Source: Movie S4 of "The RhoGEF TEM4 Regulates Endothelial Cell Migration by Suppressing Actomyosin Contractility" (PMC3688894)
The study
The authors use shRNA to deplete TEM4, an activator (RhoGEF) of Rho family GTPases, or the GTPase RhoC in human umbilical vein endothelial cells (HUVECs) in culture, and examine migration, the actin cytoskeleton and cell-substrate adhesions.

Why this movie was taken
It is the control for imaging of RhoC activation; the cells carry a non-specific shRNA (NS). Two greyscale panels show the same field. Left, RhoC-BiFC: wild-type RhoC and the Rho-binding domain of ROCKI each carry half of the Venus fluorescent protein, and the halves form a fluorescent complex when active, GTP-loaded RhoC binds the domain. Right, Lifeact-tRFP: marks F-actin, and was also used to keep the focal plane towards the bottom of the cell. Spinning disk confocal, 63x objective, 1 frame per min for 34 min (34 frames), no printed clock. Scale bar 10 µm.

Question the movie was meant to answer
Where in a control endothelial cell is the RhoC activation signal found, and does its distribution change over time as the cell and its edges move?

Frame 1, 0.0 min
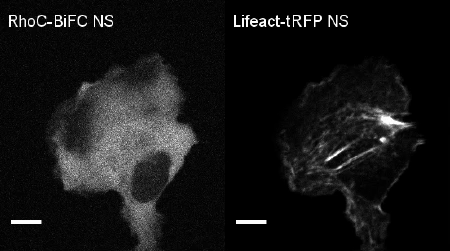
This endothelial cell crawls by pushing out broad, thin lamellae with branching actin while contractile actomyosin bundles, anchored at adhesions, pull on the substrate and draw in other edges. RhoC helps set that balance: from other work, GEFs such as TEM4 load Rho proteins with GTP (PMC3404065), and active RhoC binds ROCK, which raises myosin activity and supports stress fibres and adhesions. The NS shRNA leaves TEM4 and RhoC in place, so this cell shows the normal pattern of activation. Because joined halves of GFP-type proteins form slowly and do not separate (PMC6597557), RhoC-BiFC reports accumulated and redistributed complexes better than rapid switching.

At the start, the complex fills the cytoplasm and the tail, which is still over 10 µm wide, and is low in the nucleus, without clear enrichment along stress fibres. It is weaker in two peripheral zones that are probably thin lamella; with no volume marker, less cytoplasm could explain this as well as less active RhoC. Small stretches of margin are brighter. F-actin is organised differently: two thick stress fibres cross the cell body, finer bundles arc behind the broad front and converge on a dense, tapered corner that probably bears tension, and a thin, ruffled rim outlines the edge. The shape suggests a polarised cell, but one frame cannot show which edges are advancing.

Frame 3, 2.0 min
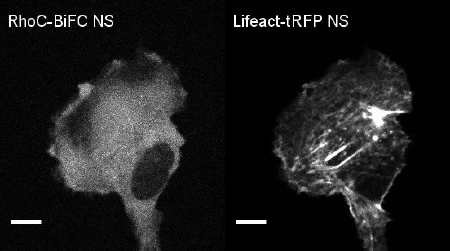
The cell is pulling in its side margin beside the nucleus while pushing the apex of the broad front outward by about 2 µm. The corner next to the nucleus withdraws about 4 µm in two minutes, and the tapered actin bundle above it rounds up into a compact mass with a thin strand still reaching outward. This supports the earlier idea of tension there: adhesions probably slipped or released and actomyosin drew the edge inward, leaving a cleft. The two central stress fibres stay in place, so the contraction is local. Lifeact brightens across the cell, which could be a focus shift and is not clear evidence of new F-actin.

The left margin does not gain ground: it pulls in by about 1 µm and then re-extends. RhoC-BiFC nevertheless marks a brighter rim outside the dim left lamella there, with patches at the front. The brightest patch is a rounded swelling bounded by F-actin, so at least this one is probably a thick ruffle or fold. Along the rest of the rim active RhoC may be gathering, although folding would look similar. The withdrawing corner and dense actin mass show no matching rise in RhoC-BiFC.

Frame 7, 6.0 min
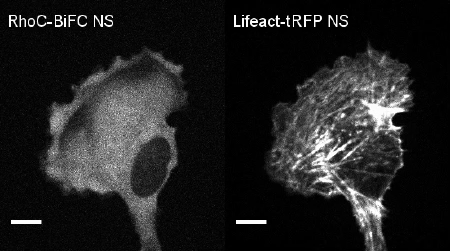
The cell is now protruding along most of its front, and the RhoC-BiFC complex has collected there. Scattered patches join by 3-4 min into a nearly continuous rim that widens to several microns in places as the margin moves out about 2 µm. The lamella behind it remains dim, although it contains F-actin arcs running roughly parallel to the edge. The rim is not especially rich in Lifeact, so the complex does not simply follow F-actin density. This weakens the folded-ruffle explanation, but without a volume marker thickness still counts. Long-lived complexes could have been carried there, so local activation remains only probable.

At the side, actomyosin probably continues to pull: the cleft rounds out beneath the dense actin mass, a nearby actin spot merges with it, and the projecting margin below retracts. RhoC-BiFC still shows no enrichment there. The central fibres now look finer and more splayed, perhaps through remodelling, though the general Lifeact rise could partly reflect focus closer to the base.

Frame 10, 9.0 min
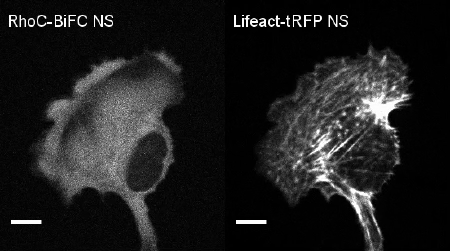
The cell is redistributing its shape: it spreads at the front-left while the margin beside the tail pulls in, and RhoC-BiFC stays with the spreading side. The lower left margin advances about 3 µm, and the nearby corner extends downward. Along the front, the RhoC-BiFC rim has become broader, brighter lobes separated by a gap near the apex, so active RhoC complexes gather in segments. These lobes hold only modest F-actin. At lower left a faint fringe lies beyond the bright band, so the newest protrusion may form before complexes accumulate, or may simply be thinner.

Between that corner and the tail, the margin retracts into scalloped arcs around a pointed remnant, probably still adherent. Actin bundles line the main concave edge and the tail, which thins from about 8 to 5 µm, as expected under tension, without RhoC-BiFC enrichment. The side cleft opens as its lower lip withdraws, and the central fibres look straighter. The nucleus shifts another 2 µm toward the front, after 1.5 µm in the preceding interval, so the cell body is already moving forward steadily.

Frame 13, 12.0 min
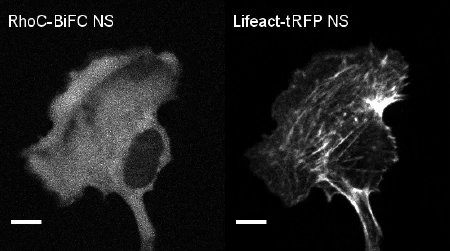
The cell keeps spreading its front, and the RhoC-BiFC complex follows the new margin. The notch between the two left-hand lobes fills in, joining them into one continuous band several microns wide, and a fainter extension reaches into the former gap at the apex. Segments of active RhoC complex can therefore merge within minutes. F-actin in this band is sparse, while more distinct actin arcs lie behind it, so the complex marks the outer lamella rather than the contractile bundles.

The lower-left corner advances about 4 µm into a point, while the margin just above it retreats. RhoC-BiFC now fills much of the former faint fringe there, without a strong rim, which fits complexes arriving after protrusion, although thickening could look the same.

The nucleus moves forward another 1–1.5 µm and the margin behind it draws in slightly, suggesting that the cell body follows the front. The dense actin mass persists without RhoC-BiFC enrichment. Lifeact dims broadly, so the fainter central fibres are not clear evidence of disassembly.

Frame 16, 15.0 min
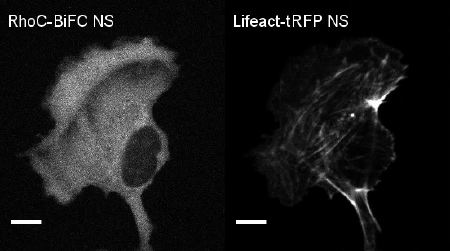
The cell is now pushing out its whole front, and active RhoC complexes line it without the earlier gap. The apex advances about 3 µm, rather more than half of it in the first two minutes, as the RhoC-BiFC band extends across it and joins the patch at the far corner; the left front also moves out about 3 µm and its band broadens to some 10 µm. Filling in step with protrusion suggests recruitment or local activation at newly extended membrane, though thickness still counts. F-actin arcs lie in the dimmer zone behind, so the contractile array and the complex-rich rim remain separate.

Elsewhere the cell pulls in. The edge between the dense actin mass and the front corner loses its fine spikes and becomes a smooth, concave bundle, as expected of a margin under tension, again without RhoC-BiFC enrichment. The lower-left point also withdraws, leaving a thin strand and no bright rim, so that extension was short-lived. Lifeact keeps dimming generally, so it is weak evidence for actin loss.

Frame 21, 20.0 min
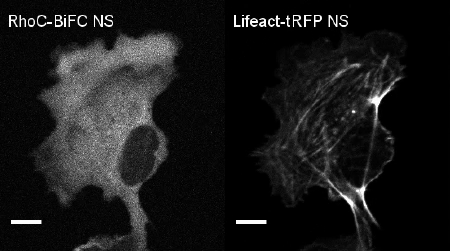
The cell keeps protruding at its front, which breaks into separate lobes, while the lower-left lamella withdraws and loses much of its RhoC-BiFC complex. The far corner and the upper-left lobe push out 4–5 µm while the notches between them stay put or deepen. The complex forms a strong band in the far corner. Along the left front its inner boundary dissolves as the dim lamella behind partly fills, so complexes may be spreading rearward, or that lamella may be thickening. At lower left the margin pulls back 1–3 µm and the complex drops from about three-quarters to under half the cytoplasmic level, leaving a dim zone that still holds fine F-actin. Complexes have probably moved out or that lamella has thinned; this does not prove that RhoC is switching off.

Contractile actin reorganises separately. A straight cable sharpens across the nuclear region, joining the dense actin mass to the tail base, where a crosswise bundle gathers into a compact node by 19 min. This probably links two tension-bearing sites, and RhoC-BiFC does not outline it. Lifeact recovers only slightly, so focus probably explains part of its earlier dimming.

A neighbouring cell spreads into view beside the tail from about 16 min, and parts of its edge also carry bright RhoC-BiFC, so edge enrichment is not unique to this cell.

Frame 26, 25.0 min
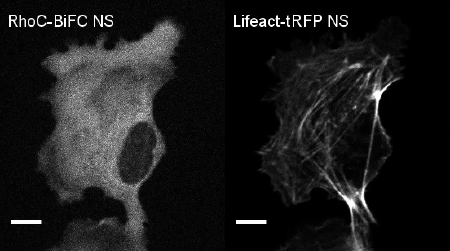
The cell now concentrates protrusion at two ends of its front while the stretch between them pulls back. The far corner extends about 4 µm, roughly half of it between 21 and 22 min, and the upper-left lobe draws out sideways into a point. Beside the far corner, the margin retreats about 2 µm, leaving short spikes that are probably still adherent.

The RhoC-BiFC complex fills the nearly Lifeact-free far corner, but its band also persists along the retreating stretch. The complex therefore marks the active edge rather than protrusion alone; RhoC may stay active during retraction, or long-lived complexes may simply be left there. The upper-left lobe's bright patch softens as it spreads, and the left lamella behind is now almost filled. A dim zone still follows the main actin arcs. The lower-left lamella stays dim as its edge slips back another micron.

The cable to the tail base remains straight while the nucleus moves about 1 µm forward and the margin beside it flattens. The pointed remnant near the tail withdraws, so it had probably lost its anchorage.

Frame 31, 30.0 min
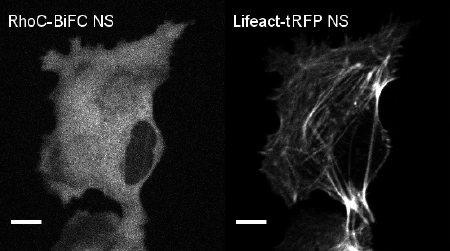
The cell's front is shifting from broad spreading to narrow, competing extensions. The far corner tapers to a tip about 4 µm farther out while its flank pulls in by about 2 µm, and the upper-left lobe splits into stubby projections between notches, probably where tension pulls back membrane between surviving adhesions. The previously sparse corner gains Lifeact signal and fine bundles, consistent with contractile actin extending into it, although focus may contribute.

The RhoC-BiFC complex remains throughout the front and briefly marks the left projections at 28–29 min. Its band no longer outshines the central cytoplasm, so the pattern is flatter. At lower left, the already dim lamella gains a brighter margin as its corner pushes out again, so peripheral enrichment can re-form away from the main front.

The nucleus narrows by about 1 µm on average and 2 µm at its tail end as a fine fibre appears along its inner flank, perhaps through compression or slight rotation. Cables from the tail node persist without RhoC-BiFC enrichment. The neighbour advances until it borders or overlaps the tail.

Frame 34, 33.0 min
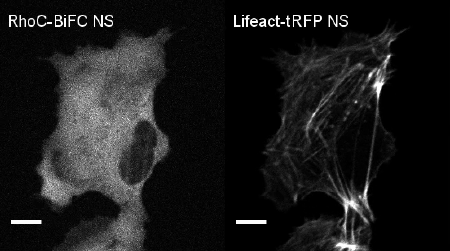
The cell is again moving its protrusion to new sites, and active RhoC complexes are found at each of them. The two drawn-out ends of the front withdraw, the far tip by about 5 µm, mostly in the last minute, and the left projections collapse to a thin strand, probably a retraction fibre. The middle of the front, which had been pulling back, pushes out about 3 µm. The RhoC-BiFC complex already fills this bulge, though not as a bright rim, and it fades in the withdrawing far corner.

The clearest enrichment is at lower left, where the corner advances and the complex rises from about 60% to 95% of the cytoplasmic level outside a dim crescent, while Lifeact stays sparse. A small complex-filled bulge also forms beside the nucleus. Thickness could still contribute.

Tail cables hold, again without RhoC-BiFC enrichment. The nucleus develops a waist on its inner flank: its tail half widens by about 1 µm and bulges across the fine fibre, while the other end stays narrow beside it. Local indentation by the fibre therefore explains the narrowing better than simple tilting, although the force is not measured. Overall, the complex shifts with active margins over minutes, not with stress fibres.

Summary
This endothelial cell moves by spreading thin lamellae at some margins while actomyosin pulls in others, and the RhoC-BiFC complex redistributes with its active edges. At 0 min the complex fills the cytoplasm, with only small brighter stretches of margin. From 2 to 6 min, as the front advances, patches join into a nearly continuous rim outside a dim lamella. The rim breaks into lobes at 9 min, then rejoins, and by 15 min it is a broad band along the front. From 20 min the front divides into competing extensions and the band loses contrast as the lamella behind it fills, while the withdrawing lower-left lamella falls to under half the cytoplasmic level. By 33 min the drawn-out tips withdraw, the mid-front bulges and the lower-left corner protrudes and brightens again.

Contractile actin follows a different course. A side corner collapses by 2 min, the tail thins from about 13 to 5 µm by 9 min, a concave bundle forms by 15 min, and by 20 min a cable joins the dense actin mass to the tail base. The nucleus moves about 8 µm toward the front between 2 and 25 min, about 5 µm of it by 12 min, and then stops advancing. The complex is not enriched along these bundles.

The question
The movie answers this partly. The RhoC activation signal is found throughout the cytoplasm, low in the nucleus, and is often enriched at the cell margin. That enrichment is dynamic: it forms as a rim by 6 min, is a broad frontal band at 15 min, fills the far corner at 25 min and is strongest at lower left by 33 min. Away from the side beside the nucleus and tail, the level in the outer few microns is higher where the edge has advanced over the preceding 4–6 min (rank correlation about 0.4–0.5). The link with the next few minutes of motion is weak (about 0.1), and at 25 min the band also persists along a retreating stretch. It therefore follows protrusion over minutes but does not mark it exclusively, and it is not enriched on stress fibres. Without a volume marker, thickness may contribute, and because BiFC complexes form slowly and do not separate, local activation cannot be told from transport, nor loss of signal from inactivation. This is one cell, with a neighbour only partly in view.

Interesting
1. A dim zone separates the rim from the central cytoplasm and overlaps the actin arcs (6–15 min). The lamella there could be thin, or could exclude or lose active RhoC. The pattern is clear, its cause uncertain. Co-expressing a cytosolic volume marker and a non-binding RhoC-BiFC mutant would test this.

2. At lower left, a faint fringe extends beyond the bright band at 9 min and fills by 12 min, and a fainter fringe also borders the fast-advancing left front at 15 min. RhoC activation may follow protrusion and perhaps help to stabilise or end it. Confidence is low: thin new membrane and slow Venus maturation would both give a lag, and in fibroblasts a RhoC FRET sensor showed activation slightly before edge motion beyond 0.9 µm from the edge (PMC3818223). Faster imaging with such a sensor and edge tracking would give the order here, and local optogenetic RhoC activation would test the effect.

3. A straight cable spans the nuclear region from about 20 min, and from about 28 min a finer fibre lies along the nucleus's inner flank, where the nucleus narrows and then forms a waist. Perinuclear actin cables shape nuclei in other cells (PMC5730574). The cable may transmit tension between the dense actin mass and the tail, and the finer fibre may indent the nucleus. The structures are clear, their mechanical role a guess. Laser-cutting each and measuring recoil and nuclear shape would test this, with 3D imaging to show whether they pass over or under the nucleus.

